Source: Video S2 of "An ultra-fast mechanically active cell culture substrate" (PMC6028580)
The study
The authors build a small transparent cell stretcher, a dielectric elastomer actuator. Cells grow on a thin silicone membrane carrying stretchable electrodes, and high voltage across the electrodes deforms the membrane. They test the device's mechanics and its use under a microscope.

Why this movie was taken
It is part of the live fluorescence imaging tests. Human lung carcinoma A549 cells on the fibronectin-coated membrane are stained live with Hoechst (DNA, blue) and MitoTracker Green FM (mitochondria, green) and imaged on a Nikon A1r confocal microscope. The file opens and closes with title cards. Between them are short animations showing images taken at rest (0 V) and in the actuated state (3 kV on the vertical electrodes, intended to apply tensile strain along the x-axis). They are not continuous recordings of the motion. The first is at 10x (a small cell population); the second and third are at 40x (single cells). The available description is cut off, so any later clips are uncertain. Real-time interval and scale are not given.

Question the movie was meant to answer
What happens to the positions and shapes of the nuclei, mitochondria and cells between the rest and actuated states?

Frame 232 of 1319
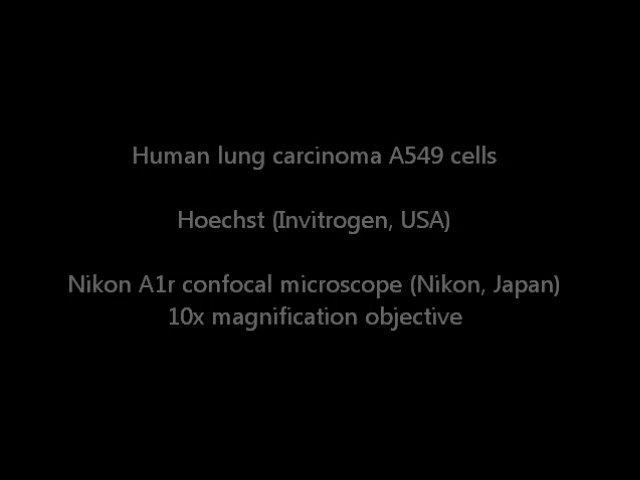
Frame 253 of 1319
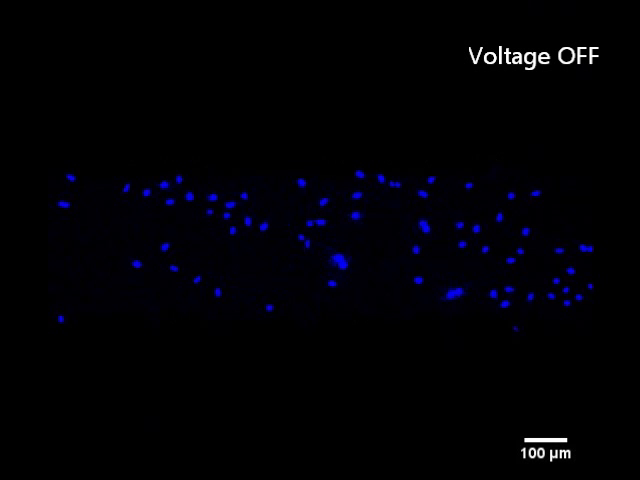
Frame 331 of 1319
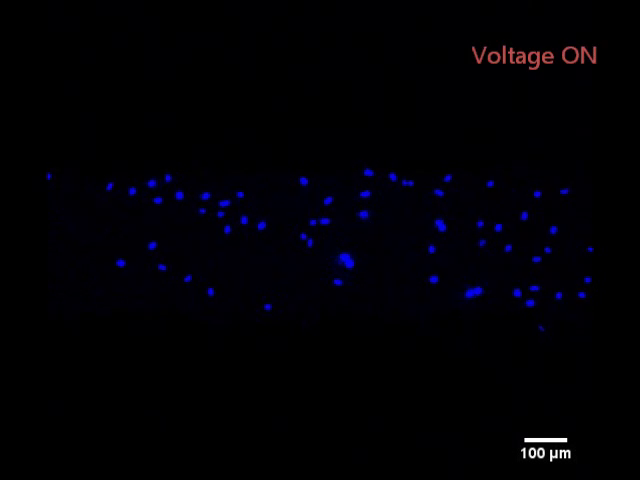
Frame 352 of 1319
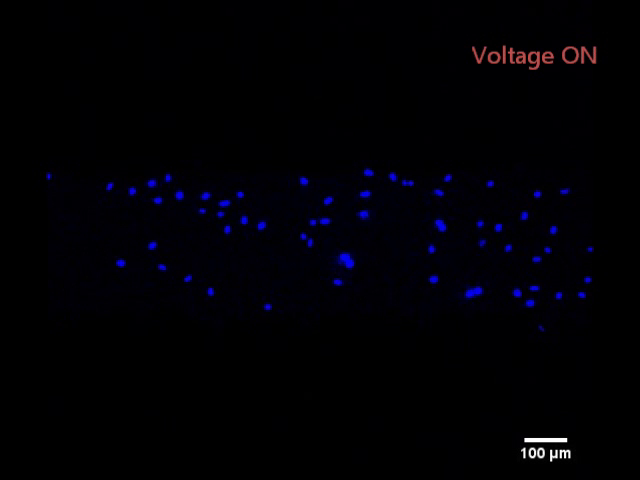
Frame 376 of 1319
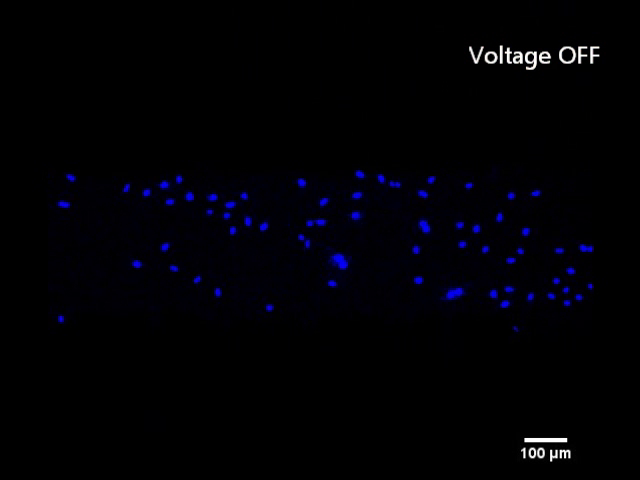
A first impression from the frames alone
Nuclei are carried apart by about 11% but barely lengthen themselves. Between the rest and 3 kV stills, widely separated nuclei gain about 11% spacing along x. The average length of roughly 30 isolated nuclei changes by no more than about 2%. It is known that lamins stiffen nuclei and that strain can be lost between adhesions, actin and LINC complexes. Strong shielding in sparse cells, which have few neighbours to pull on them, is an inference. It suggests that basal adhesions alone pass little in-plane strain to the nucleus here. One nucleus is close to the resolution limit, so only the average carries weight.

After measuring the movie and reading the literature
Stretched membrane moves nuclei more than it lengthens them
In one stretched field of lung cancer cells, the nuclei move apart by about 11%, but on average the 38 measurable nuclei lengthen much less than that, probably by no more than about 4%.

The missing tests come first. Nothing in this movie disturbs lamins, actin or LINC, there is no z-stack, and no dense field is shown. So the proposed causes are untested. The one density test available was null: in 38 nuclei, lengthening did not depend on how far away the nearest neighbour was, and the more isolated half lengthened slightly more, not less. The idea that sparse cells shield their nuclei more gets no support.

What is seen is simpler. Nuclei travel with the sheet: 56 matched nuclei spread by 11.2% in x and 0.6% in y, as the authors plot (strain 0.12). Yet the mean x length of 38-39 isolated nuclei changed by 0.1% or less, with about 1.5% uncertainty. The same measure reports 8.5% when the rest image is stretched numerically by 11%. Nucleus by nucleus, 36 of 38 lengthened less than their own simulated full stretch, and 31 of 38 less than half of it.

Zero is too strong. The actuated still is dimmer, and a display cut shrinks nuclei in both axes. The x-minus-y change resists that: mean +1.2%, interval -1.7 to +3.7%, median +2.9%, against about 10% for full and 5-6% for half transfer. By it 31 of 38 nuclei fall below full transfer, but only 22 of 38 below half. A noisier width version excludes full but not half transfer. I read the average as a few percent at most, in one field and one stretch.

The 40x clips, four nuclei in two fields, mostly agree. Mitochondria spread 5.9% and the nucleus 3.1% in clip 2, whose stretch axis is vertical because the paper prints it rotated. In clip 3 mitochondria spread 7.5%, a touching pair about 3%, a third nucleus about -1%. Against this, the pair's thresholded outline widened by about 6.5%, though it also rotates, separates and brightens; other outlines give 0-4%.

Partial strain transfer to a stiffer nucleus is the likeliest account, by inference. The source paper measures nuclear positions, not lengths, and says stretch is not directly transferred to intracellular elements; Figs 1, 4, 6 and Supplementary Note 7 add no nuclear length. The nearest paper opened finds nuclei taking about half the strain in dense MDCK layers. What remains new is one low-resolution value for A549 cells.

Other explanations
1. Focus or display change hides lengthening. For: cells move about 30 um out of plane at 10% strain and need refocusing at high magnification; ON nuclei are dimmer at 10x. Against: x-minus-y shape change resists a display cut and is below full transfer on average. About 12% as the whole explanation; about 50% that it hides 2-4%.
2. Pixels too coarse to register 11%. Against: synthetic 11% and 5% stretches are recovered; these were made from already compressed frames, so the test is somewhat favourable. About 3%.
3. Cells ride along loosely attached. Against: in 2 of 2 40x fields mitochondria deform 6-7.5%; the 10x cells themselves are untested. About 5%.
4. Nuclei tilt or change height, so in-plane length misses the deformation. No z-stack; untested, about 5% as main cause.
5. Shielding is stronger because cells lack neighbours. Within-field density test null; no dense field. About 7%, as an addition to the main explanation.

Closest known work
Nearest: PMC12308074 (opened, passages), MDCK monolayers at about 25% strain: mean nuclear strain about half the cell strain, broad between cells, LINC-dependent partition. Same: live two-state imaging, nuclei stretch less than the substrate. Differs: dense layer, other cells, larger strain, finer images. Left as new: only the value for A549 cells in a sparse field, one stretch, at poor resolution.
Others opened in passages: PMC12919192, a model with nuclear strain scaling with membrane strain; PMC4655352, nuclear aspect ratio of stem cells on stretched scaffolds; PMC8630312, whole-cell strain and density-dependent movement, no nuclear strain; PMC8432354, review of nuclear mechanics; PMC7596055, PMC3964308, no nuclear strain in passages returned.
Could not be opened: PMC324542, PMC3149255, PMC3230019, PMC4472080, PMC6816703. That wild-type nuclei deform little under substrate strain has long been known is from memory, unchecked.

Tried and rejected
Four alternations as repeats: rejected, same two stills. Second chroma subsampling as a control: rejected, shift alone added 5.5% width. Splits by nuclear orientation and by brightness: no clear lengthening. Split by neighbour distance: no dependence. Intensity-adjusted intercept +0.8%. Outlines of the touching pair in clip 3: widening about 6.5%, reported as contrary, but confounded by rotation, separation and brightness. Ellipse fits at 40x scatter by up to 3% between repeats.

